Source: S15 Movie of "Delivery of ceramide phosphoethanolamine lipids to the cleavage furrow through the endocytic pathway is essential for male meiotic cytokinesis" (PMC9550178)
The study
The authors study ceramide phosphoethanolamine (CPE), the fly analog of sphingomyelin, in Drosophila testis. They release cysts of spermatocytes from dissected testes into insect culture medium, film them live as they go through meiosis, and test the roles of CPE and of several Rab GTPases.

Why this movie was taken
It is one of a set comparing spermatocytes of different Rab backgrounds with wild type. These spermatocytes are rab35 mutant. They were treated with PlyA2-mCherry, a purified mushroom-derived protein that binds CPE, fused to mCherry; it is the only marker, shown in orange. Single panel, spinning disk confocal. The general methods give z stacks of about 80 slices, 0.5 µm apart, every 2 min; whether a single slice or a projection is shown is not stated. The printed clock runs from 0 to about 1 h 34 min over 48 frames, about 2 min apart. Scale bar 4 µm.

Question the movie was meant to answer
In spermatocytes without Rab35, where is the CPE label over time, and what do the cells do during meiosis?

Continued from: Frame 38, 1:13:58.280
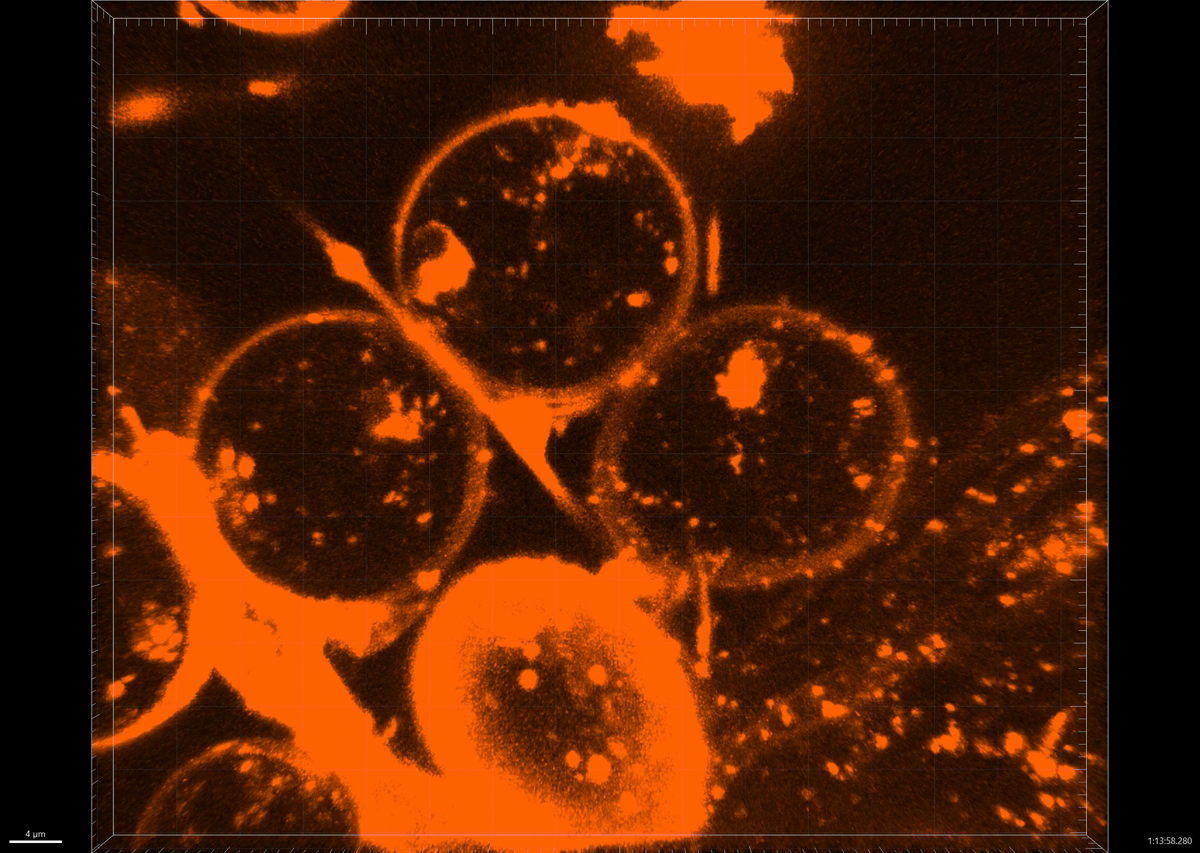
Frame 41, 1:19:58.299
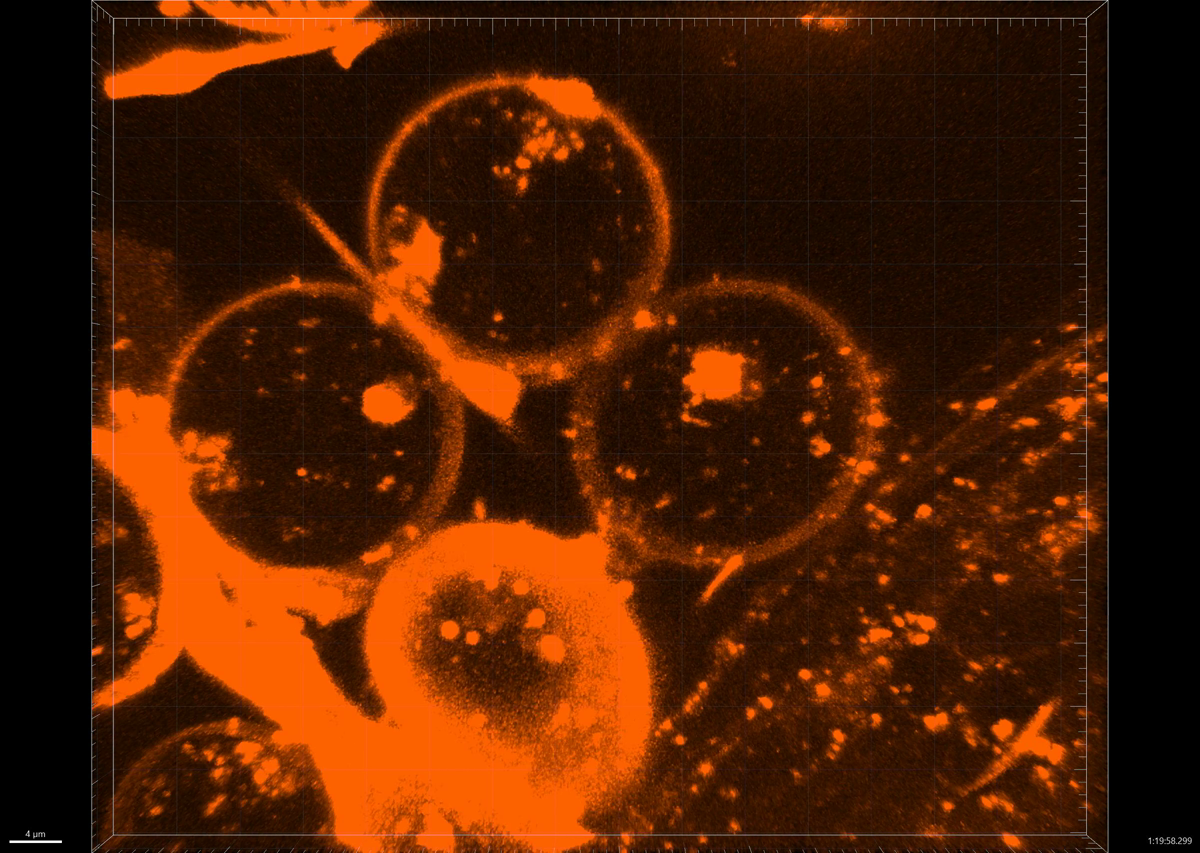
The three failed spermatocytes stay single and round, about 22–23 µm across, with the right cell losing most of its remaining elongation. None refurrows, so the right cell's regression now looks complete and, without Rab35, no cell has recovered over this period.

Their internal CPE continues to condense. In the left cell, the branched body becomes a compact, nearly round mass about 4 µm across within 4 min and stays that way, while the group at the opposite cortex persists. In the upper cell, the newer group under the contacted cortex tightens into a cluster of still separate puncta, while the dense mass keeps its place and keeps changing outline. Endosomes are probably being drawn together along microtubules and packed or partly fused; saturation hides which, and the centres they collect at are unmarked. Poor return of CPE to the surface without Rab35 could add to this store, but return is not measured.

The right cell's mass persists near 4–5 µm throughout, favouring a stable body over one briefly crossing the plane. It has only scattered puncta along one side, not a clear second centre.

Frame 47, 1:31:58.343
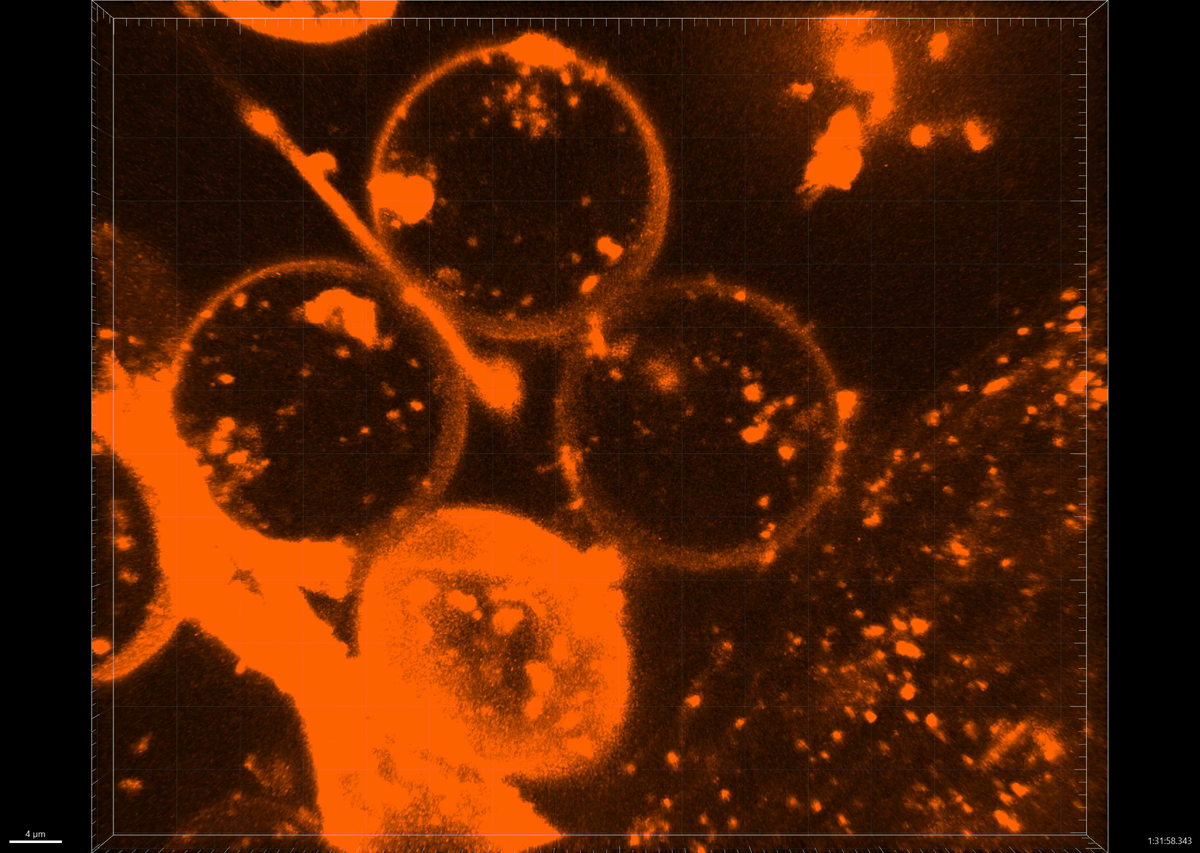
The three failed spermatocytes remain single and round, about 22–23 µm across. No furrow has returned roughly 24 min after the right cell collapsed or nearly an hour after the upper one did, so without Rab35 the failure looks lasting within this recording.

The cells' internal CPE stores are still active. In the upper cell, the irregular mass rounds up to about 4–5 µm against the cortex, while the second group stays a cluster of separate puncta, so the two groups condense to different degrees. In the left cell, the compact mass travels about 6 µm, mostly sideways around the cell at a nearly constant depth beneath the cortex, and becomes elongated and irregular again. The punctate group on the other side stays put, so the whole cell has not simply turned in this plane, and the two are no longer opposite each other. The mass is therefore a mobile body, perhaps tethered to a moving microtubule centre, rather than one fixed to the cortex.

The right cell's mass fades, returns as lobes, then fades to a blurred haze, so it is probably moving through focus, not dispersing. Puncta along its far side look more grouped, but do not establish a second centre.

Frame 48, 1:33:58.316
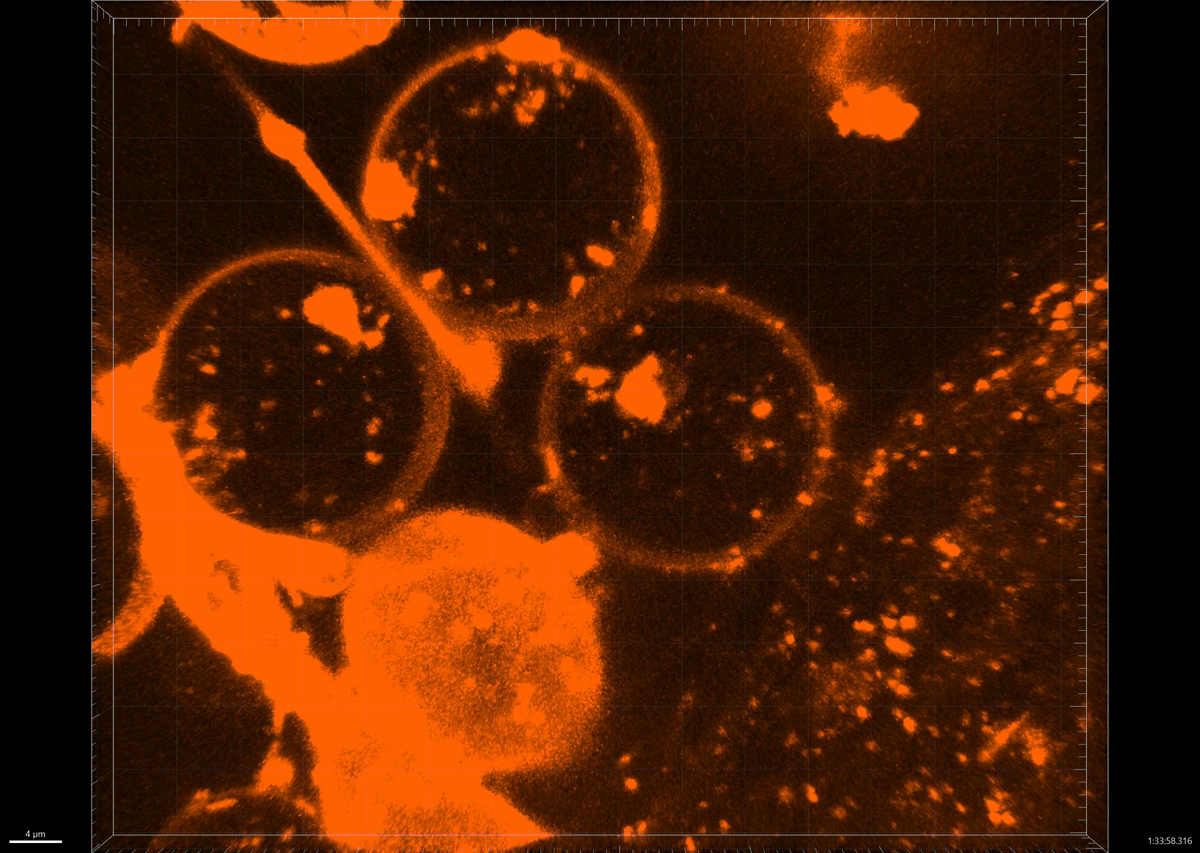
The three failed spermatocytes end the recording as single round cells, about 22–23 µm across and without furrows. The right cell's CPE mass returns sharply, about 4 × 5 µm, where only a haze remained 2 min ago. That supports a lasting body moving through focus rather than dispersing. Smaller CPE bodies lie beside it, but the far-side puncta look less grouped, so a second centre remains unsupported. The upper and left cells each hold a dense mass and a separate punctate group. Retained centrosomes could explain the masses, but the upper cell's present second group replaced an earlier one elsewhere, and the left cell's mass has moved around the cell, so two fixed centres are not shown. The heavily labelled neighbour's interior fills with haze, probably because it is now cut nearer its surface.

Overall, without Rab35, all three cells furrowed and gathered CPE bodies at the midzone, then regressed. Ring constriction and CPE arrival therefore do not suffice. Endosomes may fail to fuse with or stabilise the furrow, but fusion was never resolved, and three cells alone cannot prove that Rab35 loss is the cause.

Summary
Dividing spermatocytes close an actomyosin ring while adding membrane at the furrow; CPE from the surface can be taken up into endosomes. In this rab35 mutant movie, PlyA2 first marks the plasma membrane strongly, with scattered internal puncta in round cells (0:00). Two cells elongate and begin furrowing by 0:12; the third follows, and all three are constricting by 0:26. Large CPE-positive bodies, probably endosomes, gather at the division plane from about 0:20 and form chains across the narrowing openings by 0:32. Other CPE gathers at a pole in the upper and right cells by 0:34.

The furrows then regress one by one. The upper cell reopens from about 10 to 16 µm at 0:30–0:32 and loses its furrow by 0:36. The left cell merges its halves at 0:44–0:46. The right one opens at about 1:06–1:08 and loses its last notch by 1:10. Each rounds up, probably under cortical tension, and none refurrows by 1:34. Internal CPE collects into dense, persistent masses, perhaps along microtubules toward centrosomes, which are unlabelled.

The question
The movie answers this well for description and partly for cause. CPE lies at the plasma membrane and in internal puncta (0:00), gathers as large bodies at the furrow (0:20–0:32; see 0:26), then occupies scattered puncta and large internal masses (1:04–1:34). All three cells start cytokinesis, constrict substantially and then fail (0:32–0:36, 0:46, 1:06–1:14), ending as single round cells (1:34). In the companion wild-type movie (S13), two clearly seen cells under the same label narrow to a thin connection, with CPE puncta beside it. Each stays two-lobed for nearly an hour, so treatment and imaging alone need not cause failure. Both backgrounds gather CPE at the furrow; what differs is whether the furrow holds. Whether the mutant's bodies fail to fuse is unresolved, since fusion is never visible. Three mutant cells from one preparation, without rescue, cannot prove that Rab35 loss is the cause.

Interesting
The surface PlyA2 rim narrows and internal CPE grows (0:00 versus 1:34), but not together. Much of the narrowing comes early, by 0:18 even in the third cell, before it furrows. Bright internal area rises about fourfold in the left cell, mostly after 0:46. Simple transfer from surface to store therefore explains it poorly; poor return without Rab35 is still possible. Confidence is low, because bleaching, saturation and focus also contribute. Pulse-label and washout with unsaturated, whole-volume measurement, in mutant and wild type, would test it.

Polar CPE clusters appear in the right cell while it is still divided (0:34), so they do not result from failure. Failed cells keep dense masses (1:34), perhaps endosomes at retained centrosomes. But the upper cell's second group breaks up around 1:00–1:06 and another appears elsewhere, beside touching labelled material, so two fixed centres are not shown. Centrosome, microtubule and endosome markers, plus microtubule depolymerization, would test it.

The cells fail at different stages: the upper one early, the right one about 44 min after furrowing began, with halves of about 21 and 13 µm (0:46). As spheres, these would together hold the volume of one 22–23 µm cell, and both rims are sharp then, so the unequal split is probably real. Attachment of the ring may weaken variably, rather than at one fixed step. Confidence is moderate for timing and inequality, low for mechanism. Myosin and anillin markers with volume reconstruction in many cells would test both.

